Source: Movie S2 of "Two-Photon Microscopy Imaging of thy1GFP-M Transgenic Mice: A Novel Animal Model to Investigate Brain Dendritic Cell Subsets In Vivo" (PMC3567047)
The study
The authors use two-photon microscopy through a cranial window in living adult thy1 GFP-M mice, a line engineered to express GFP in about 10% of neurons, to look for GFP-labelled cells other than neurons at the brain surface, film their behaviour, and then type them in fixed tissue.

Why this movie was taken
It is part of the basic in vivo description of such cells, here in a field with a blood vessel at the pial surface. Green is GFP; in this line it also labels neurons, including their dendrites. Red is sulforhodamine 101 (SR101), applied briefly to the cortex before the window was placed, to show vessel walls; the other red objects are not identified. Single panel; each frame is a maximum projection of optical sections 2 µm apart. The printed clock runs from 0.00' to 46.62' (read as minutes) over 112 frames. No scale bar is visible. The last frame shows a very different view from the first; the paper does not explain this.

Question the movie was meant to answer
Where is the rounded green cell relative to the vessel wall, and does its position or shape change over time?

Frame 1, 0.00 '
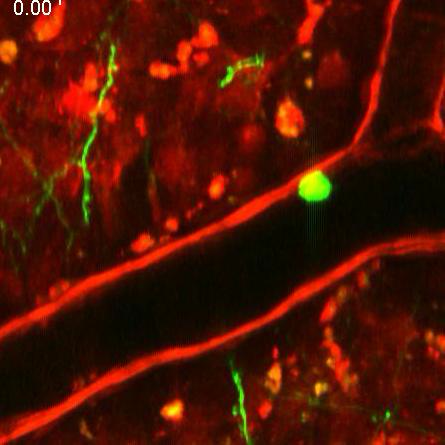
The system is the living cortical surface, where a pial vessel passes among the superficial branches of neurons. Its wall separates flowing blood from brain tissue and from the cerebrospinal fluid (CSF) of the subarachnoid space, in which pial vessels run (PMC8950577). In other work, leukocytes are caught by adhesion molecules on activated endothelium, then arrest, crawl and sometimes cross the wall; macrophages lie along the outer face of pial vessels (PMC8950577), and T cells can crawl through the subarachnoid space (PMC10151683). SR101 outlines the two walls and a side branch, while the unstained lumen stays dark. Thin, irregular GFP-positive processes in the tissue on both sides are probably dendrites of the labelled neurons, cut into short lengths by the imaged depth.

One GFP-positive cell does not look neuronal: it is compact, rounded and bears no visible process. It touches one wall just before the branch, with nearly all of its body over the lumen side. It is probably a leukocyte, either held against the endothelium from the blood side or lying on the roof or floor of the vessel from outside; the projection collapses depth and cannot tell these apart. Its crisp outline argues only that it is held, since a cell carried freely in fast blood should be smeared or missed during scanning.

The film will test whether it stays put, crawls, spreads or leaves. One frame cannot show motion, and GFP alone does not give its identity.

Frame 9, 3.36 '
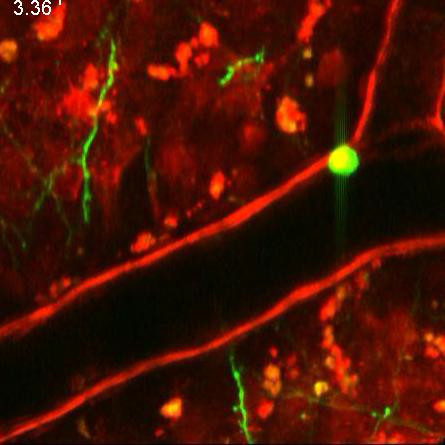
The GFP-positive cell is crawling along the vessel wall. In 3.36 minutes it advances a little more than its own diameter and reaches the mouth of the side branch, moving fairly steadily and staying in contact with the wall. The walls and neuronal processes hold their positions, so this is the cell's own displacement and not tissue drift.

That pace is far too slow for free flow or for rolling, which in other vessels covers many cell lengths per minute. It fits adhesive crawling, in which leukocytes use integrins to grip endothelial ligands while actin remodels the cell. The outline supports this: it becomes angular, lengthens briefly along the wall, then rounds up again without extending a long process.

The cell now overlaps the wall more, but in a projection this does not show that it is crossing; a perivascular cell crawling on the outer face would look similar. Flow direction is not visible, so whether it moves with or against the blood is unknown.

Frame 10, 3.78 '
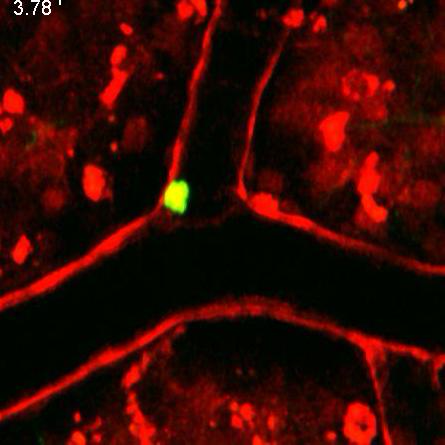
The GFP-positive cell has rounded the corner at the branch point and now lies against the near wall of the side branch. The field was re-aimed between these frames, so most of the apparent jump is not cell movement. Measured against unchanged tissue landmarks, the cell advanced about one and a half diameters, following the wall rather than being swept into the main vessel. This favours continued adhesive crawling.

The implied speed is several times the earlier pace, but re-aiming may have taken time the clock does not count, so faster crawling is not established. The cell is now slightly elongated and lobed, probably through actin remodelling as it turns.

Both branch walls are now visible, and the cell's body stops almost exactly at the stained wall line, lying on the lumen side. It is therefore not bulging into the tissue beside the branch. This fits a cell inside the vessel, but a cell on the outer roof or floor would look the same. Neuronal processes have largely vanished, which probably reflects the new field, depth or gain rather than neuronal change.

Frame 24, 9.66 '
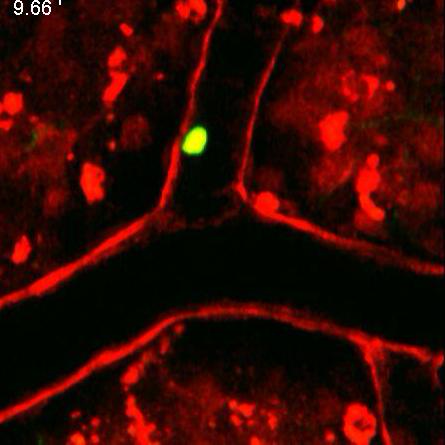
The GFP-positive cell keeps crawling up the side branch, away from the main vessel, and covers about two of its own diameters in 5.9 minutes. This matches its pace before the re-aim, so the apparent burst at the corner probably included time the clock did not count.

Its advance is uneven. The cell barely moves at first, then elongates with a tapered rear pointing back toward the junction. It takes its largest step as that tail disappears, then continues more compact and smooth. This sequence fits amoeboid crawling, in which the front grips and actomyosin contraction pulls in the rear; in other leukocytes the tail is called a uropod.

By the end the side wall is visible as an unbroken line, and the cell barely touches it in projection. That argues against crossing here. A cell still moving this slowly is probably held by the vessel's roof or floor, out of view in projection, from either the inner or the outer face.

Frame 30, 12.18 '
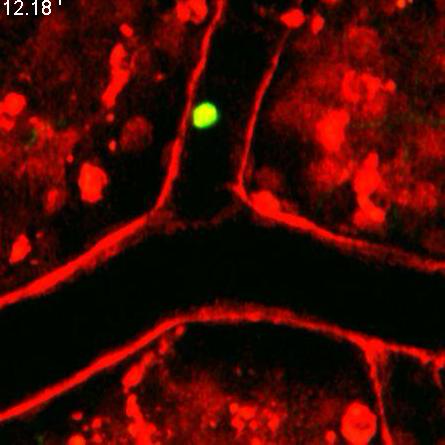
The GFP-positive cell continues up the side branch at about its earlier pace, advancing roughly one diameter in 2.5 minutes while the walls stay in place. It also drifts slightly toward the branch's midline, so a thin dark gap now separates it from the side wall it had been following.

Losing visible wall contact without being swept away strengthens the idea that it is gripping the roof or floor of the vessel. It also argues against the cell crossing the side wall here. An outer-surface cell crawling over the vessel would still look the same.

Its shape again changes with its movement. It starts as an oval aligned with the vessel, briefly develops a faint tapered rear just before its largest step, and ends nearly round. This modest repeat of the earlier sequence supports amoeboid crawling, probably with actomyosin contraction drawing in the rear, although neither the cytoskeleton nor adhesion molecules are labelled.

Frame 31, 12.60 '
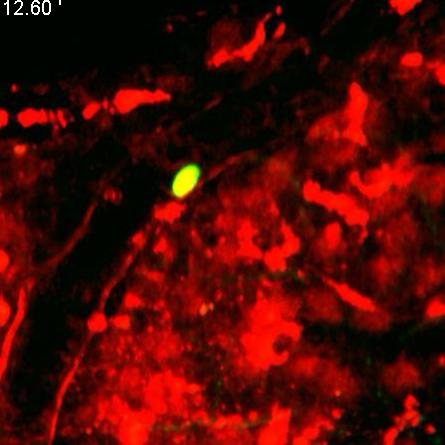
The GFP-positive cell has travelled far along the side branch, still heading away from the main vessel, and now lies at the opposite wall, where that wall bends. The field was re-aimed, but a pair of SR101-bright bodies on this wall and the branch walls themselves appear in both views. Against them the cell has moved about ten diameters, and its former position, still in view, is empty.

The clock counts only 0.42 minutes, while the earlier pace would need roughly half an hour. Either uncounted time passed, or the cell detached, was carried by fluid (blood if it was inside the vessel, CSF if outside) and was caught again. A second, similar cell is also possible. The frames cannot separate these, so no speed can be given here.

The cell is now a smooth oval aligned with the wall, suggesting renewed adhesion and polarisation. The change of side fits movement within the vessel or over its surface. Wall staining is faint and patchy here, so crossing cannot be judged.

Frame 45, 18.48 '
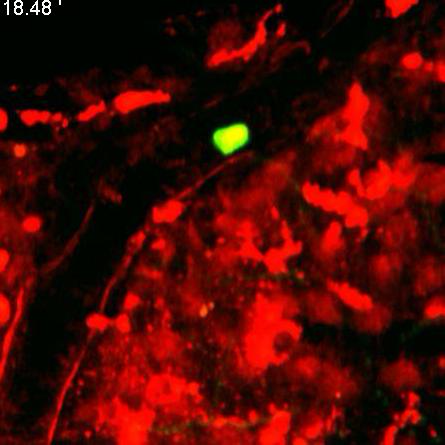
The GFP-positive cell crawls on in the same direction along the vessel, then nearly stalls and changes shape. It covers about two diameters in 5.9 minutes, but most of that comes steadily before about 16.4 minutes; afterwards its pace falls to roughly a third.

While moving, it is a smooth oval hugging the wall. As it slows it becomes angular, stretches obliquely to its path with a blunt narrow end trailing, then gathers into an irregular block. This looks like a pause in polarised crawling, probably with actin protrusions testing new directions, although it could be rearranging its grip.

A narrow gap now separates the cell from the wall, and SR101 marks an unbroken line where it had been. The cell remains on the lumen side, so nothing indicates crossing, though an outer-surface position over the vessel is still possible. Its return to the earlier pace makes uncounted crawling time a plausible explanation for the large jump, without ruling out fluid transport or a second cell.

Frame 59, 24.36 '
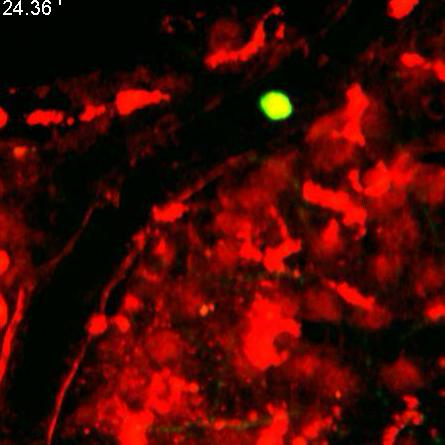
The GFP-positive cell has resumed crawling, so the earlier stall was a pause rather than lasting arrest. It advances about one and three-quarter diameters in 5.9 minutes, in the same direction along the vessel and fairly steadily, while the SR101-marked wall and neighbouring bodies stay in place. Recovering the old heading suggests that it kept its polarity or is following a persistent cue, possibly blood flow or an endothelial signal; neither is visible here.

As movement restarts, the block-like body shows a faint bulge at its rear, then becomes an oval with a short point toward the front. It later turns angular and lobed before ending compact. These small changes fit amoeboid crawling, probably by actin extension and rear contraction, with no long process.

The cell also moves farther from the wall it had followed, into the dark vessel band. This again suggests grip on the roof or floor and gives no sign of crossing the side wall, but inner and outer surfaces remain indistinguishable.

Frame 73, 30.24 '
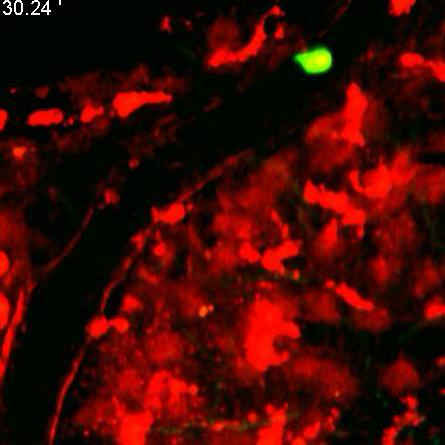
The GFP-positive cell has crawled obliquely across the vessel, from mid-width to beside the wall opposite the one it followed earlier. It covers nearly two diameters in 5.9 minutes, steadily until about 29 minutes and then apparently more slowly, while the SR101-marked surroundings hold position. A slow crossing without being swept away further supports grip on the roof or floor, although the inner and outer surfaces remain indistinguishable.

Its front-rear axis turns as it reaches this side. It first narrows along its path, becomes a wedge with the narrow end trailing, and shortens into a block. It then stretches more nearly along the vessel, ending with a blunt front and a pointed rear. The late tail suggests a uropod forming as the cell repolarises alongside the wall, probably through actin-driven advance in front and actomyosin contraction behind.

The cell's tapered end reaches the faintly stained wall edge, but its body stays on the lumen side, so contact is plausible and crossing is not shown.

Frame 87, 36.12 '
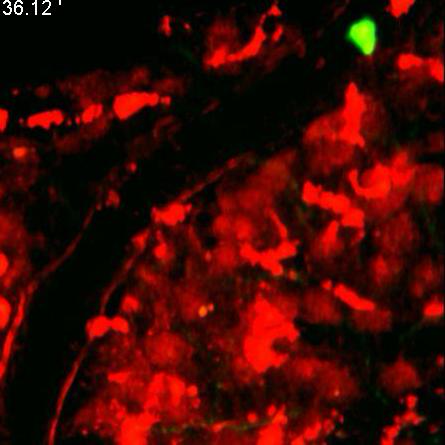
The GFP-positive cell keeps crawling in the same direction along the vessel, covering about one and three-quarter diameters in 5.9 minutes, so the slowing near 30 minutes did not become arrest. It starts slowly, moves fastest at about 33 to 34 minutes, then eases, while the SR101-marked surroundings stay in place. It also leaves the wall its rear had reached and returns toward mid-vessel. That contact was therefore transient and did not lead to crossing.

The pointed rear shortens into the body as the cell picks up speed, again probably by actomyosin contraction. A bulge then appears on the flank facing the opposite wall and becomes a narrow end pointing across the vessel, while the body goes on travelling along it. This may be a side pseudopod exploring the surface without capturing the leading edge, or a rear that has swung sideways. Either way, shape and heading are only loosely coupled here. Grip is still probably on the roof or floor, inner or outer face unresolved.

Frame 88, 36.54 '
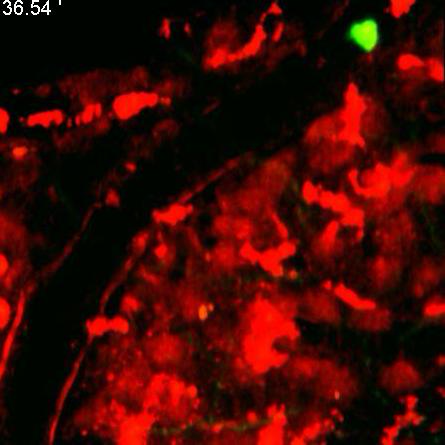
The GFP-positive cell barely moves in this 0.42-minute step. Its displacement is a small fraction of its diameter, no more than its slow crawling pace predicts, while the SR101-marked walls and neighbouring bodies stay in place.

Its narrow end, which pointed across the vessel, is slightly shorter and blunter, and the body is a little more compact. If this continues, it would mean that the cell is withdrawing the projection, probably by actomyosin contraction, rather than using it to set a new course. One step of this size is within the cell's usual flicker of shape, so it does not yet decide between an exploratory pseudopod and a rear that had swung sideways.

The cell remains within the dark vessel band in projection, with no sign of crossing the wall or detaching. Whether it grips the inner or outer face is still unresolved.

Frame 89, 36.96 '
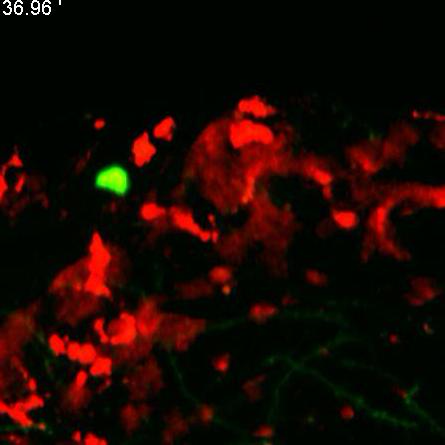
The GFP-positive cell is still crawling slowly in its established direction. The field was re-aimed, but the SR101-bright bodies beside the cell recur in the same arrangement. Measured against them, it moved only about a sixth of its diameter, as its recent pace predicts. Unlike the earlier re-aims, this one needs no long uncounted pause or ride in the blood, and the matching neighbourhood leaves little doubt that this is the same cell.

Its front is now smoothly rounded, while the rear edge is slightly hollow between two blunt corners. The projection toward the side wall has been reduced to one of these corners. This favours partial withdrawal over a change of course, probably by actomyosin contraction, though the shape change is small.

The newly visible tissue contains branched GFP-positive processes, probably neuronal dendrites, unlike the compact crawling cell. No continuous vessel wall is stained around the cell here, so crossing and which face it grips cannot be judged.

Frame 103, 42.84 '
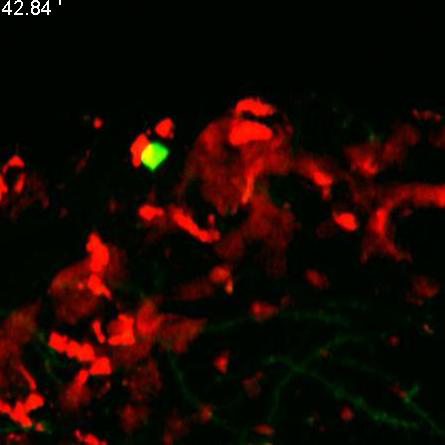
The GFP-positive cell crawls steadily past one of the SR101-bright bodies beside it, covering about one and two-thirds diameters in 5.9 minutes. It first overlaps the body at about 39 minutes, slides across it and begins to emerge on the far side, with no clear change of speed. The body stays in place and its hidden part reappears as the cell moves on, so the cell neither pushes nor carries it away.

The mixed signal stays mostly within the overlap, so it probably reflects projection of two objects and not SR101 uptake. The cell may be passing above or below the body, or touching it only briefly. Nothing suggests prolonged contact or engulfment.

The hollow rear fills in as the cell becomes oval, stretches briefly oblique to its path, rounds up and ends angular. Its visible profile also ends roughly a fifth smaller. Rounding up through actin remodelling could do this, but so could a change of depth that leaves less of the cell in the imaged volume. No stained wall borders this path, so crossing and which face it grips remain unresolved.

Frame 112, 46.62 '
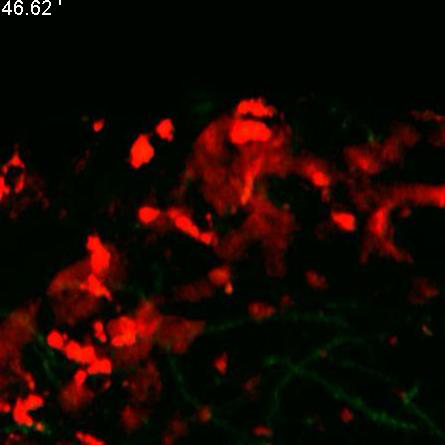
The GFP-positive cell crawls on while its visible profile shrinks, and then leaves its crawling site abruptly. Until 45.36 minutes it keeps roughly its earlier pace and heading, clearing the first SR101-bright body and brushing the second. Both bodies stay in place and the cell carries no visible SR101 away, so the earlier mixed signal was projection overlap. The profile loses about a third of its area: the cell goes from oval to wedge to slender without lengthening, and its GFP signal weakens while the dendrites keep theirs. It is probably sliding out of the imaged depth, although stronger polarisation could also narrow it.

By 45.78 minutes its old position is empty, and a faint, diffuse GFP patch lies about one and a half diameters farther along the same heading. If this is the same cell, that step is roughly ten times its crawling pace. The patch then advances only a little and loses more than half its brightness by 46.62, so it is not swept away at once. Weakened grip with brief transport by blood or CSF, or climbing out of the depth range, could explain this; the region ahead is almost unstained, as if the tissue leaves the imaged volume there. Lysis seems less likely without debris, but crossing of the wall is neither shown nor excluded.

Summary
A compact GFP-positive cell, probably a leukocyte, crawls along a pial vessel for most of the movie. SR101 outlines the vessel wall, and the cell's slow, persistent movement suggests adhesion to it. From 0.00 to 3.36 minutes the cell follows the main wall to a branch, and by 3.78 it has entered that branch. It continues at roughly one diameter every three minutes, cycling between rounded, angular and tapered shapes, as in amoeboid crawling driven by actin and actomyosin. At 12.60 the view is re-aimed and the cell lies about ten diameters farther on; uncounted time, transport by fluid or a second cell could explain this. It nearly stalls after 16.4 minutes, resumes its heading, meanders between the walls and passes SR101-bright bodies from about 39 minutes. Its visible profile shrinks as it passes them. Between 45.36 and 45.78 it leaves its site, and a faint patch farther along the same heading fades until 46.62. The re-aims largely explain why the last view differs from the first.

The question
The movie answers this partly. Position and shape clearly change: the cell touches the main wall at 0.00, lies in the side branch at 9.66, mid-vessel at 24.36, and farther along at 36.54, where it is wedge-shaped after earlier being rounded or oval. Its body mostly overlaps the dark lumen and touches the side walls only at times. Near the branch corner up to about a fifth of it overlaps beyond the wall line, but inside the branch it stops at that line. This fits crawling on the inner face, or on the roof or floor from outside; the maximum projection cannot separate them. No frame shows it crossing the wall. After 36.96 no continuous wall is stained near it, so its final position relative to the wall is unknown.

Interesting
1. The cell moves from a wide vessel into a narrower branch. If it is inside a vein this would be against the flow; in an artery, with it. Neither vessel type nor flow is visible, so I am sure of the route only. Its pace does not settle which face it grips. Patrolling monocytes inside vessels crawl at about 12 µm/min in microvessels and 36 in arteries (PMC5742122), and T cells outside vessels in the inflamed spinal subarachnoid space at about 4 to 5 (PMC10151683). At a guessed width near 10 µm this cell would fall near the slower range, but no scale bar confirms it. Plasma dye with line scans would give flow direction, and unprojected stacks would show the face.

2. The cell regains its heading after the stall (18.48 to 24.36), and side projections do not redirect it. It may keep internal polarity or follow flow or an endothelial cue; the vessel may also simply channel it. Persistence is clear, cause speculative. Imaging actin while altering flow or blocking integrins or chemokine receptors would test this.

3. The cell narrows without lengthening, dims, then vanishes from its site within 0.42 minutes (45.36 to 45.78). Leaving the imaged depth is the likeliest reading of the shrinking profile, but it may also have detached into blood or CSF or begun crossing. The loss is clear, but linking the faint patch to this cell is uncertain. Faster, deeper stacks with a plasma dye and an endothelial marker would separate these.

